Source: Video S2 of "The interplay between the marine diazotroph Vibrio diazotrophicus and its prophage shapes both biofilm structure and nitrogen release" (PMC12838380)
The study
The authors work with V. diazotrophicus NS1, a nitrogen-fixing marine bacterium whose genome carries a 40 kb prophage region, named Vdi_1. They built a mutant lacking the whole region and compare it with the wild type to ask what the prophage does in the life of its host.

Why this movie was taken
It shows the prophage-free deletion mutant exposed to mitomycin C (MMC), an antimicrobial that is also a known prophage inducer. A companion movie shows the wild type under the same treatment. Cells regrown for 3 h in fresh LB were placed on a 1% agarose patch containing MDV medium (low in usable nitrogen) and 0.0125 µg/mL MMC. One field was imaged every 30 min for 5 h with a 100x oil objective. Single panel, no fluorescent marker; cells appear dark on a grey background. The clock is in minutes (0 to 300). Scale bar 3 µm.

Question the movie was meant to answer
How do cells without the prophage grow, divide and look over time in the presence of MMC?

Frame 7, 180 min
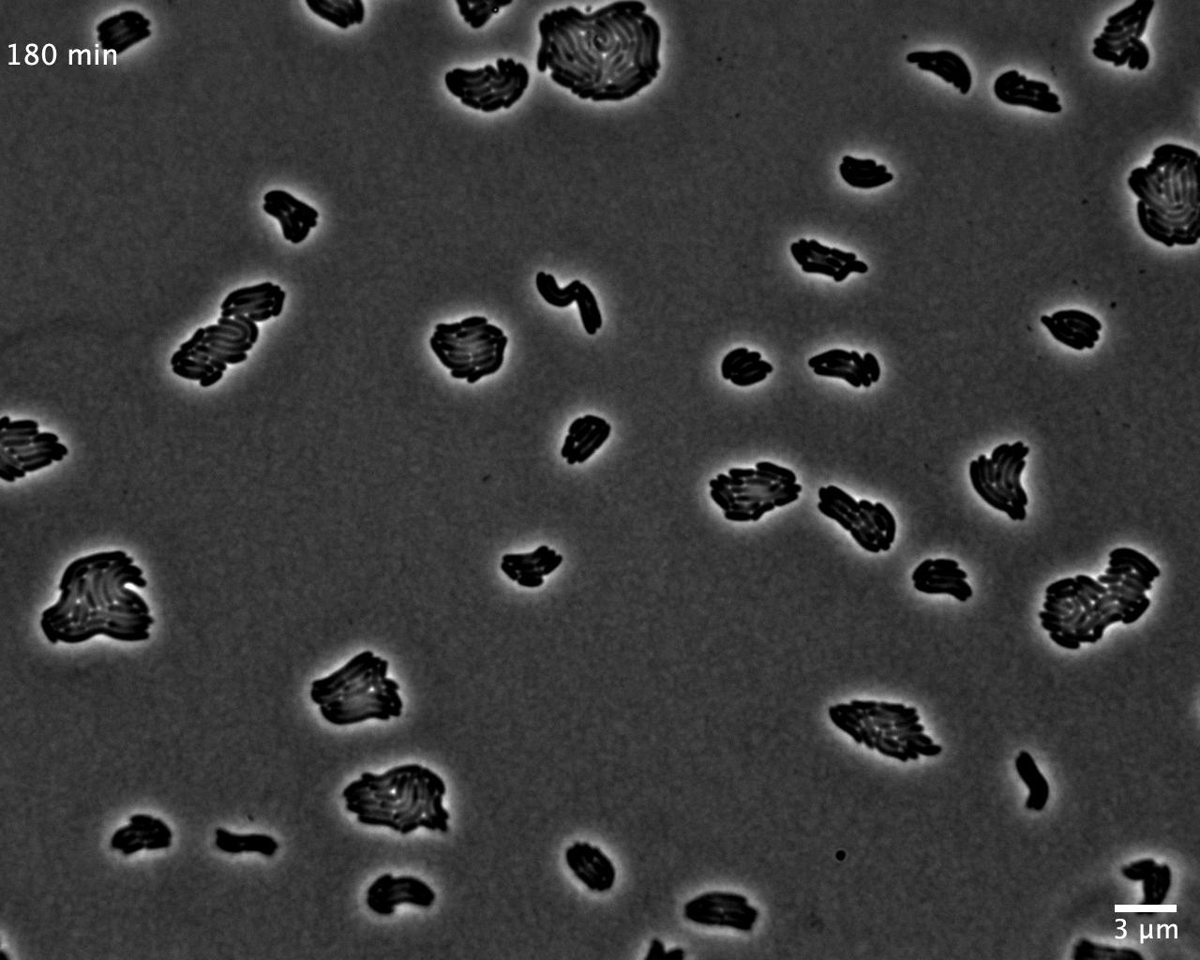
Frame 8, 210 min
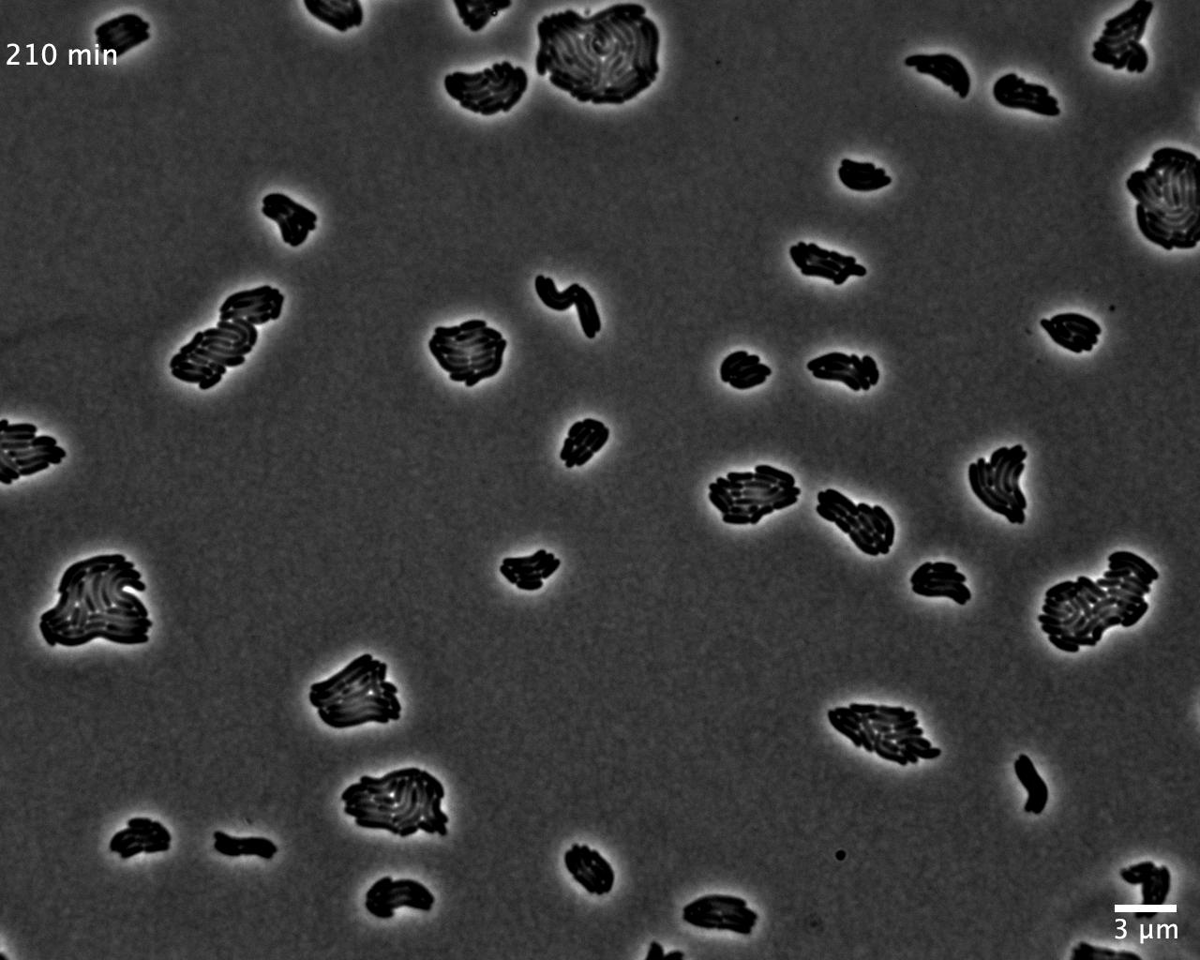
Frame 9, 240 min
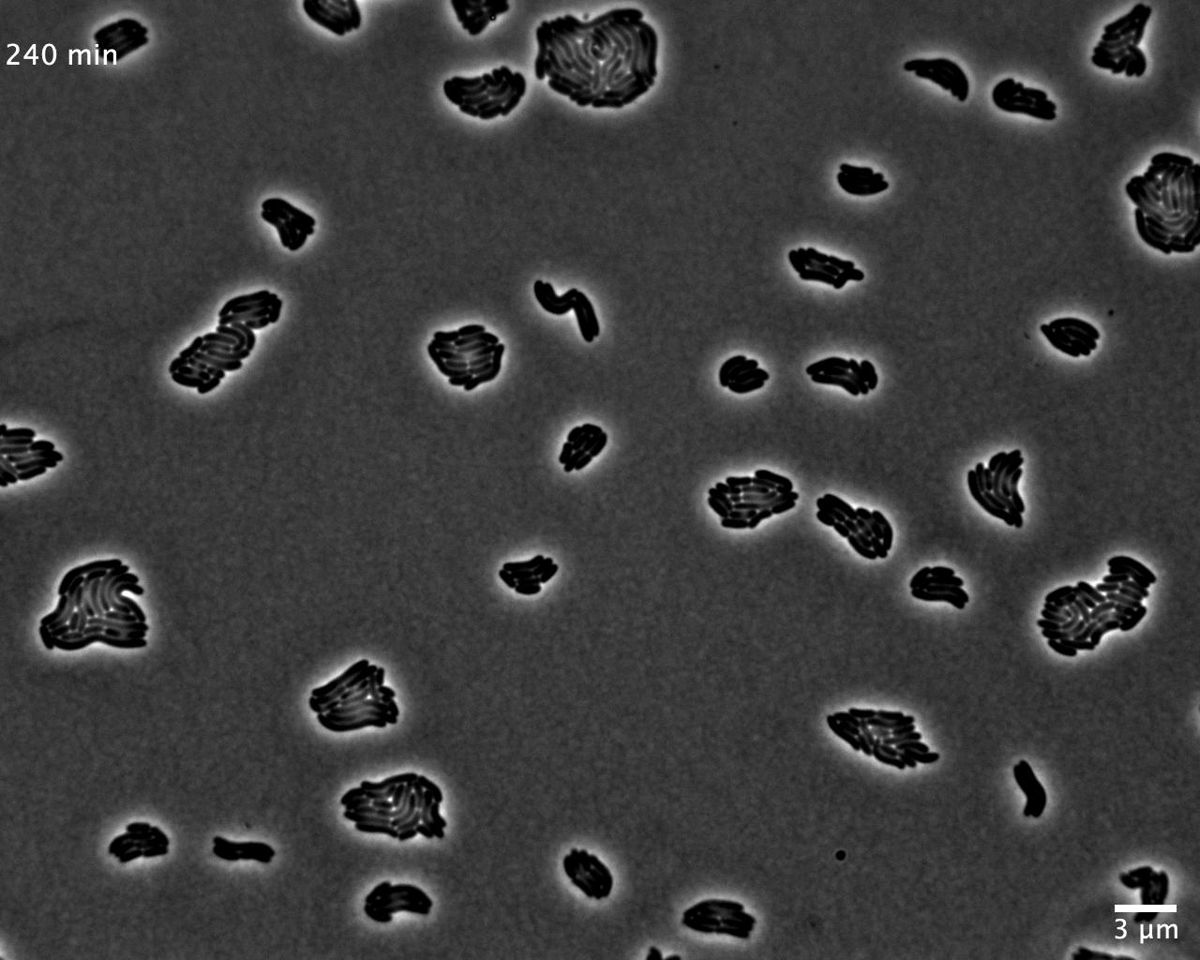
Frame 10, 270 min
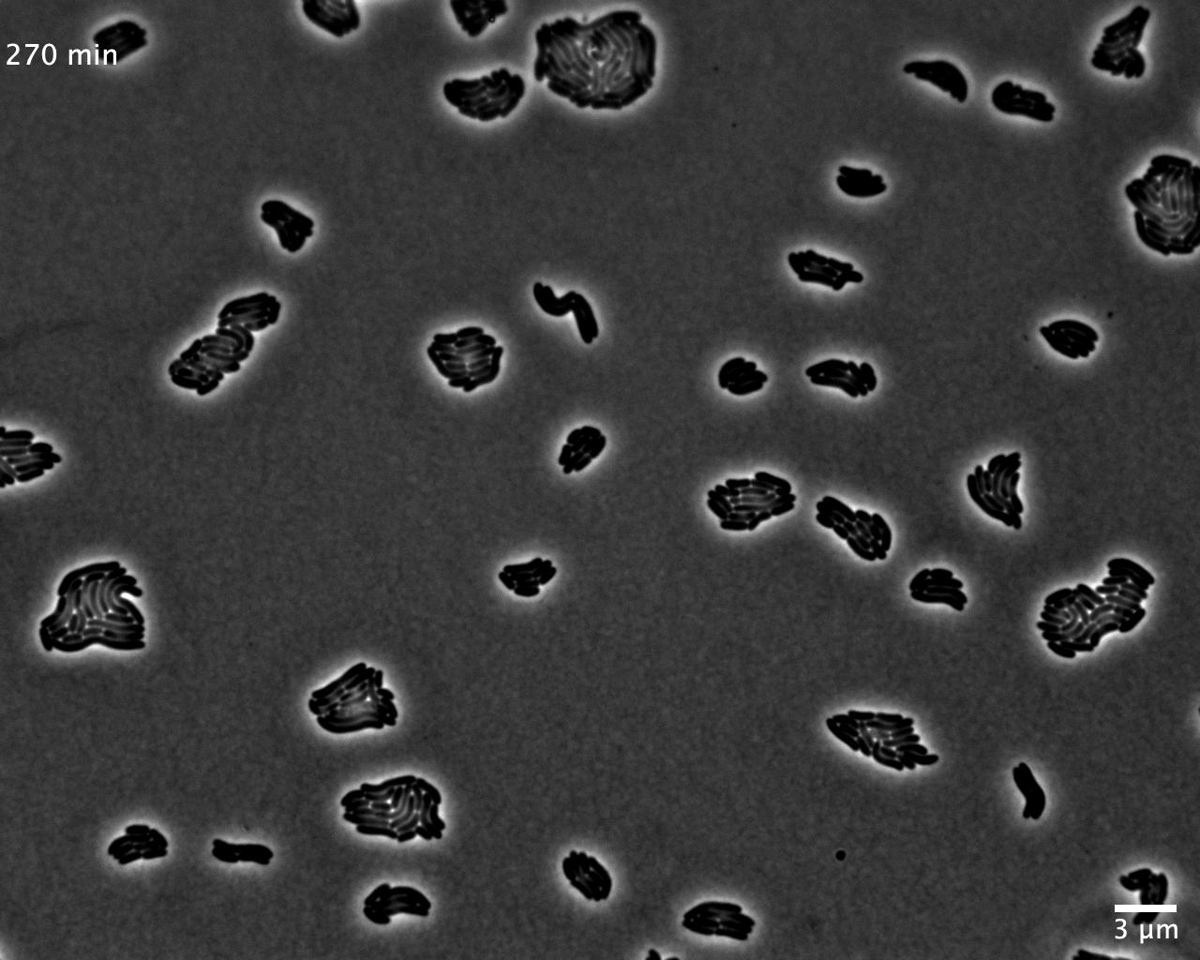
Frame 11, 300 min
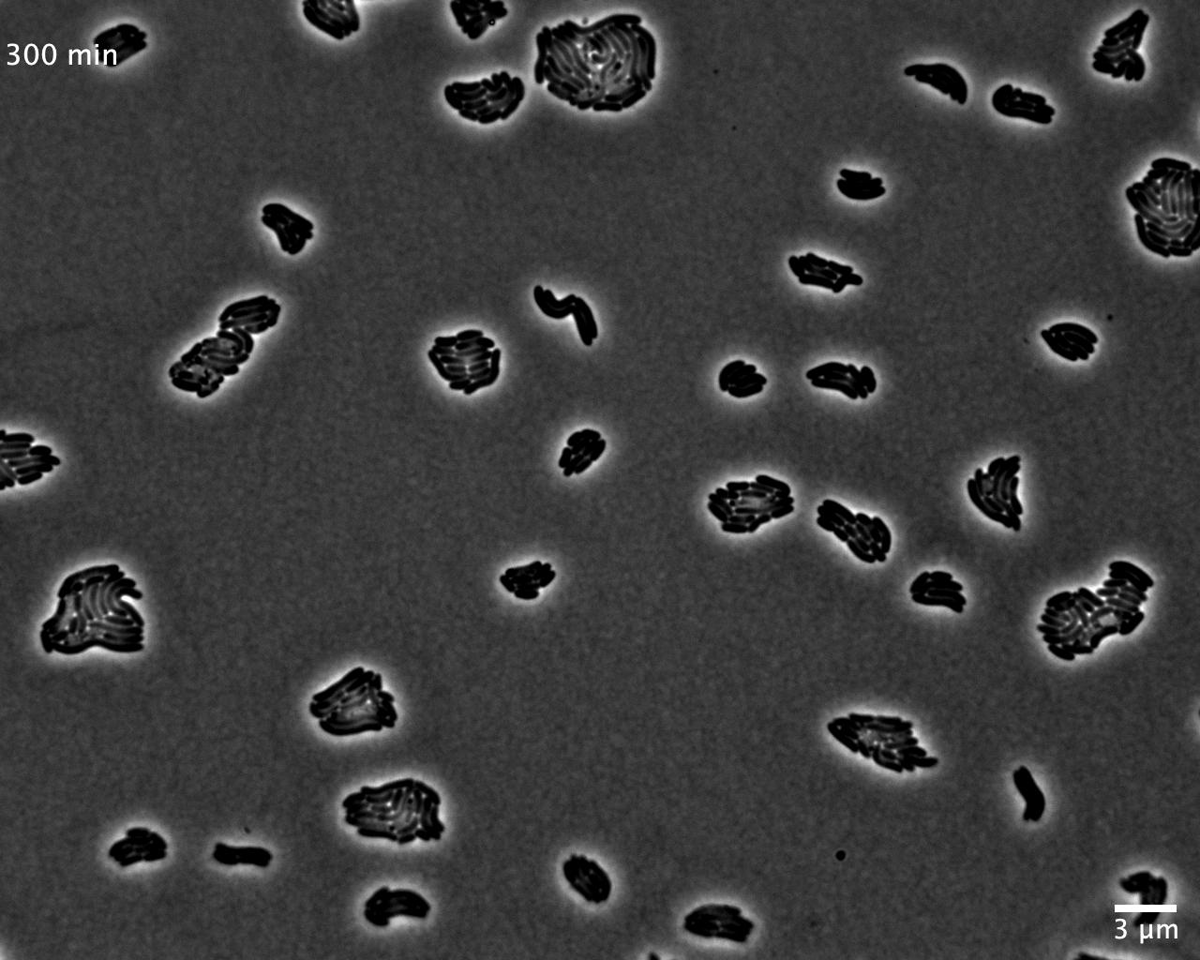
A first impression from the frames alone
Cells without Vdi_1 still lose their contents late, one to two hours after growth has stopped. Frames: rods that stayed dark for over four hours turn into pale or mottled patches of up to about one cell. The patch in the triangular group persists, and affected colonies increase to at least eight at 300 min. Neighbouring rods stay dark and in place, so a focus change is unlikely. Established knowledge: mitomycin C can induce prophages through SOS, but Vdi_1 is deleted here. Inference: the loss needs a route independent of Vdi_1, such as another phage-like or bacteriocin element, starvation autolysis or delayed drug damage. It begins well after growth stops, so death is uncoupled from growth.

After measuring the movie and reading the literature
Prophage-free Vibrio cells go pale after growth stops
In one movie of a marine Vibrio whose only detected prophage was deleted, cell-sized patches in 8 of 35 colonies on a mitomycin pad turned abruptly pale and grainy one to two hours after growth stopped, which looks like late loss of cell contents; whether the drug, starvation or something else causes it is untested.

The tests that would settle this cannot be run on the available files: no viability dye, no drug-free pad, no replicate, nothing after 300 min. What follows rests on phase-type images of one mutant movie.

Vibrio diazotrophicus cells lacking their only detected prophage grow on a mitomycin pad into flat microcolonies and then stop. In 26 whole colonies, area reaches its plateau by about 150-180 min and falls about 8% after 210 min. Then, in 8 of 35 colonies, cell-sized areas turn pale. Brightening is at control level until 240 min, then 4 bright versus 0 dark patches at 270 min and 14 versus 1 at 300 min; the test recovers 101 of 105 synthetic ghosts. Close views show rods replaced by grey granular areas while adjacent rods stay put. So the late change is real, and a focus shift is unlikely.

Three measurements narrow the claim. Six of the 14 patches at 300 min were already about as bright as background at 270 min, so 'dark for over four hours' fits only 8. One of five earlier patches darkened again, so movement explains some. One colony that looks affected by eye was missed by the detector and is not counted. Most patches appear only in the last frame, so their persistence is unknown.

That Vdi_1 is not required follows from the genotype (PCR, no particles), if the patches are emptied cells, which is inferred. That another phage-like element is needed does not follow: mitomycin damage, exhaustion on the low-nitrogen pad, or both suffice. Death may begin earlier than the visible change, so its uncoupling from growth is untested.

The wild-type movie shows no late surge, but only 42-59% of synthetic ghosts are recovered there, so the strains cannot be compared.

The paper uses the movies only for elongation. Fig 6 plots a mitomycin-dependent rise of small organic carbon and urea in the mutant, without an ammonium rise, and Fig 4A an OD plateau without a fall: some content loss without Vdi_1, in a minority at most. The nearest opened study, prophage-free V. natriegens, shows cells affected by mitomycin but mostly intact over a shorter test; Burkholderia without prophage endolysins dies with little DNA release. What is left as new is modest: late pale cells in a prophage-free Vibrio after growth, not remarked by the authors. A drug-free pad with propidium iodide, imaged longer, would decide it.

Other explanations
1. Focus or display change. For: sharpness rises at 300 min. Against: 14 bright vs 1 dark blob, neighbours unchanged, 4 of 5 early patches persist. About 4% as the main cause.
2. Gaps, tilt or movement of shrinking rods. For: projected area falls about 8% after 210 min; 1 of 5 early patches reverts. Against: inter-rod gaps are small and white, patches are grey, granular and rod-wide. About 11% as the main cause; probably explains some single patches.
3. Residual defective phage, tailocin or other lysis cassette. For: abrupt, sometimes adjoining cells, an SOS inducer present. Against: one prophage by Phigaro, no particles; these do not exclude a small or bacteriocin-type element. About 10-15%.
4. Starvation alone. For: follows growth arrest, low-nitrogen medium. Against: early for starvation death (established knowledge). Untested without a drug-free pad; overlaps with drug damage, about 30%.
5. Remaining Vdi_1 DNA or wild-type contamination. Against: PCR lacked internal Vdi_1 product, no particles. About 2%.

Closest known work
Nearest opened: PMC6696956, prophage-free Vibrio natriegens under MMC. Same: a Vibrio freed of prophages, live imaging with MMC, cells still affected (elongated). Differs: 90 min in rich medium then water shock; OD like untreated; most prophage-free cells intact; no late ghosts in the passages read. Left as new: late, post-growth pale cells in a prophage-free Vibrio, seen in one movie.
PMC10710452 (opened): Burkholderia H111 without three prophage endolysins, and P. putida IsoF with no prophage: MMC cuts CFU while OD holds, no significant extra eDNA from the triple mutant. Same: killing without prophage lysis. Differs: predicts dead but unemptied cells, partly against the ghost reading.
PMC12838380 (opened, source): bulk DOC and urea release in the mutant.
Abstract only, not opened: PMC4834629 and PMC8609362, pyocin-cluster lysis genes, precedents for rival 3.

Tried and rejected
Mutant-versus-wild-type comparison: too insensitive in wild type (42-59% recovery) to claim a difference. Deep-interior location: not different from chance. Large-colony bias: confounded by non-independence and detectability. Whole-field area as a growth measure: distorted by crop and threshold jumps, replaced by per-colony area. Blobs at 150->180 min: 33 bright vs 30 dark, from growth and rearrangement, not counted. Left colony 26: seen by eye, not by the detector, so left out of the count.

